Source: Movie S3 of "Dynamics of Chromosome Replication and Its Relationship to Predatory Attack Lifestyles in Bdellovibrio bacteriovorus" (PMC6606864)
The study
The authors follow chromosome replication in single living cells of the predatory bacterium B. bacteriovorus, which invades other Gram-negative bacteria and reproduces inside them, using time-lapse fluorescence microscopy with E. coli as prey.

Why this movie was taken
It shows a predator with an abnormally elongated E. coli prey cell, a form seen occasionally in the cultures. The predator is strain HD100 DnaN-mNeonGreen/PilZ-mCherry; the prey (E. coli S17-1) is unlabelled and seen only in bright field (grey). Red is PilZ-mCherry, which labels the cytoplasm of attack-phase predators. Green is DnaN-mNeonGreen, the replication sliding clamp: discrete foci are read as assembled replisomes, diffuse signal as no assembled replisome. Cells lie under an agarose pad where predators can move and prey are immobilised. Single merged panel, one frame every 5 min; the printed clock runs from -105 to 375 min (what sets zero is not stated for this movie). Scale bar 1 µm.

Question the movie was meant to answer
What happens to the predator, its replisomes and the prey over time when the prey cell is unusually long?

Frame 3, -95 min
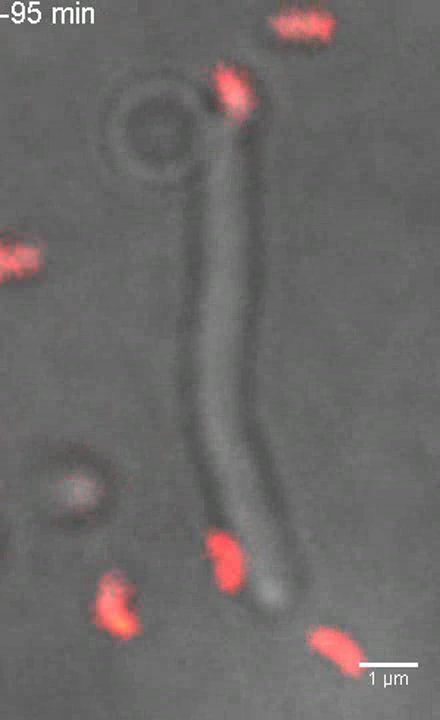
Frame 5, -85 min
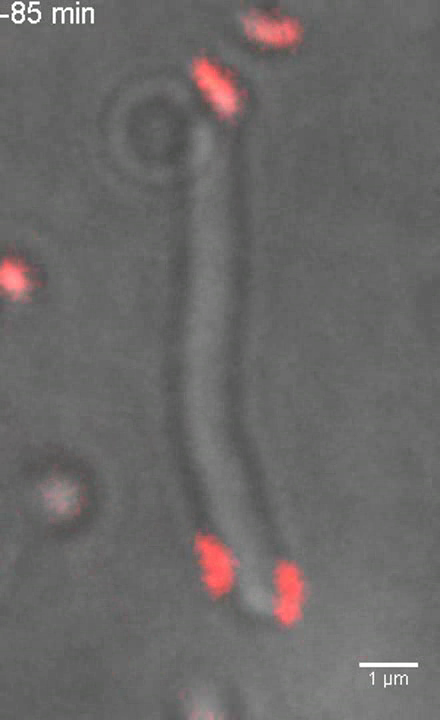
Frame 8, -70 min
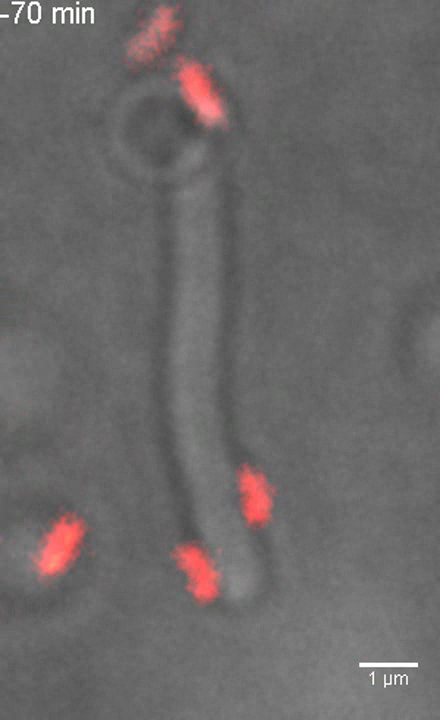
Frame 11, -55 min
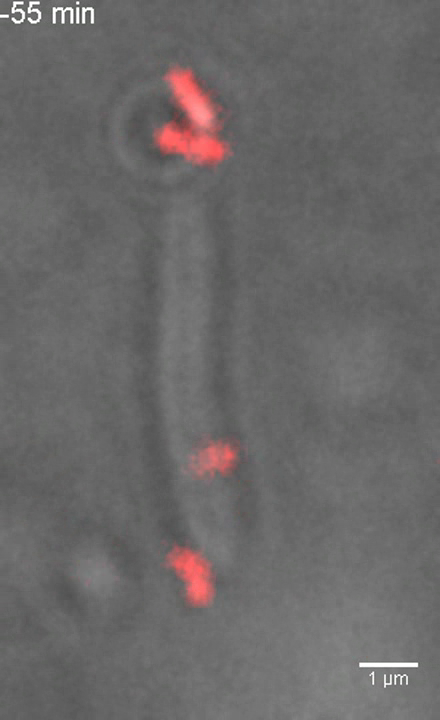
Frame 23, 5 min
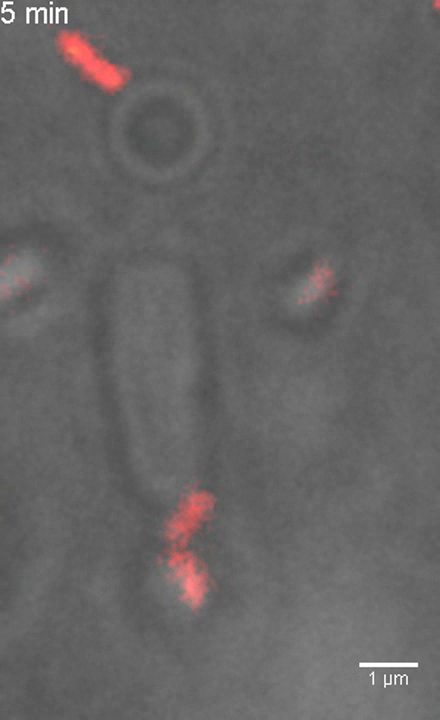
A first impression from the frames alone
The prey's bright body retracts, but attached predators stay where the ends were, as if an emptied envelope remained. The bright prey body shortens from about 8 to 4 µm, while the upper predator and the lower flank predator barely move. At -40 and -25 min a further predator lies along the prey axis in the upper gap. A faint cap remains above the blunt upper end at -10 min, and the invader later settles below the lower end. The notes read the stationary predators as not attached. The alternative is that they were attached to an outer envelope that never shortened while the protoplast pulled away inside it. Apparent bdelloplast compaction would then partly be plasmolysis-like withdrawal, leaving large periplasmic pockets at the poles. The upper part is ambiguous because a ring-like body lies there.

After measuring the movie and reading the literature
Shrinking prey leaves outside predators where they were
In one long E. coli cell, the bright body shortened by about half during invasion while predators beside its former ends barely moved; the cell also widened, as in ordinary rounding, and leftover envelope at the ends is possible but unproven.

A rod-shaped prey invaded by Bdellovibrio normally rounds up as the predator softens its wall. Here, in one cell (1 of 1 elongated prey), the prey is about 8 µm long. The first reader saw its bright body shorten while predators at its ends stayed put, and proposed that an envelope kept its length while the protoplast withdrew. The test that would decide this, an envelope label, does not exist in the movie.

The shortening is real: 8.0 µm at frame 5, 4.2 µm at frame 22, with almost no stage drift. Two of three predators touching the prey at frame 8 moved under 0.2 µm along the axis while the ends withdrew about 2 µm. The third is the invader and travels to the lower pole.

The strong reading fails. The body widens from 1.16 to 1.84 µm between dark rims; estimated surface falls 15% or stays level, and volume rises. Focus affects these widths, so only the direction is safe. It is the direction of rounding, not withdrawal inside a fixed shell. Late in the cycle the predator's green signal spans 5.3 µm, or about 5.9 µm with bright-field bodies judged by eye, never 8.

A weaker reading survives at the lower pole: the filament later extends 0.9 µm below the contracted body, and a second outline lies there in frames 36-49. The source figure draws its outline round the invader in the same place. The upper pole is doubtful. Green reaches only 0.2 µm above the body. The faint cap clearly exceeds the control 95th percentile in 2 of 9 windows, and its tracking correlation is not significant (p=0.07). A diffraction fringe or later re-expansion (frames 46-50) could explain it. Whether the outside predators are attached, tethered or lodged is untested; the upper pair left together by frame 18.

The other movies show normal prey, with stranded predators in 0 of 3 by eye, so there is no replicate.

The paper reports the contraction and oval bdelloplast. Rounding through wall modification is established, and wild-type bdelloplasts are evenly wall-labelled. What is left as new is the fixed position of outside predators beside one contracting prey, and an open question about its upper pole.

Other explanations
(1) Envelope never shortened and the protoplast withdrew inside it: about 7%. For: near-stationary predators, faint cap, 15% fall in rim surface. Against: widening and no volume loss; filament and progeny never fill the original 8 µm; no outline reaches the upper predator. (2) Stationary predators are merely lodged in the agarose or against the ring object, and the cap is a diffraction fringe of the blunt body end: about 12%. For: the ring overlaps the upper site, cap contrast is near background, and a fringe would also follow the body sideways. Against: a dark line parallel to the prey axis in the gap in averaged frames. Lodging is also compatible with the best explanation. (3) Thin tethers or blebs left at the old poles hold the predators: about 6%, not resolvable here. Drift or a splice is not supported: the ring is stable and shortening runs through consecutive frames 10-14.

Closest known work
Nearest: PMC6606864, the source (opened): same cell, contraction and rounding reported. Left as new: the outside predators' fixed positions, the shape measurements, and the unproven upper remnant. PMC3276566 (passages opened): rounding linked to predator endopeptidases Bd0816/Bd3459 and a 'flaccid' wall; no elongated prey or polar remnant in the passages read. PMC10127604 (passages opened): HADA-prelabelled prey walls, wild-type bdelloplasts spherical and uniformly labelled, predator between prey wall and cytoplasmic membrane; nearest to the proposed test, but fixed at 30 min and not on elongated prey in the passages read. PMC10482364 and PMC6985089 (passages opened): reviews, rounding through wall modification. PMC10294633 (passage opened): prey size and division mode. PMC10225642 and PMC10769870 (passages opened): nothing matching found.

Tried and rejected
An automatic axial run-length measure ran into the ring and predators and was discarded. A half-plateau threshold on a straight axis underestimated length and was replaced by a curved-axis trace, which itself fails at several late frames. An automatic bright-field progeny extent was saturated by ring and debris, so only green extents are measured. The cap correlation over all windows was not significant; the r=0.99 from the local search is not independent proof. Control bands in a check reach 5.6-7.4 in some windows, as high as the gap signal. Searches for plasmolysis, protoplast retraction and elongated prey gave no direct match; older electron microscopy was not reachable, so absence is weak. A check opened an unrelated paper.

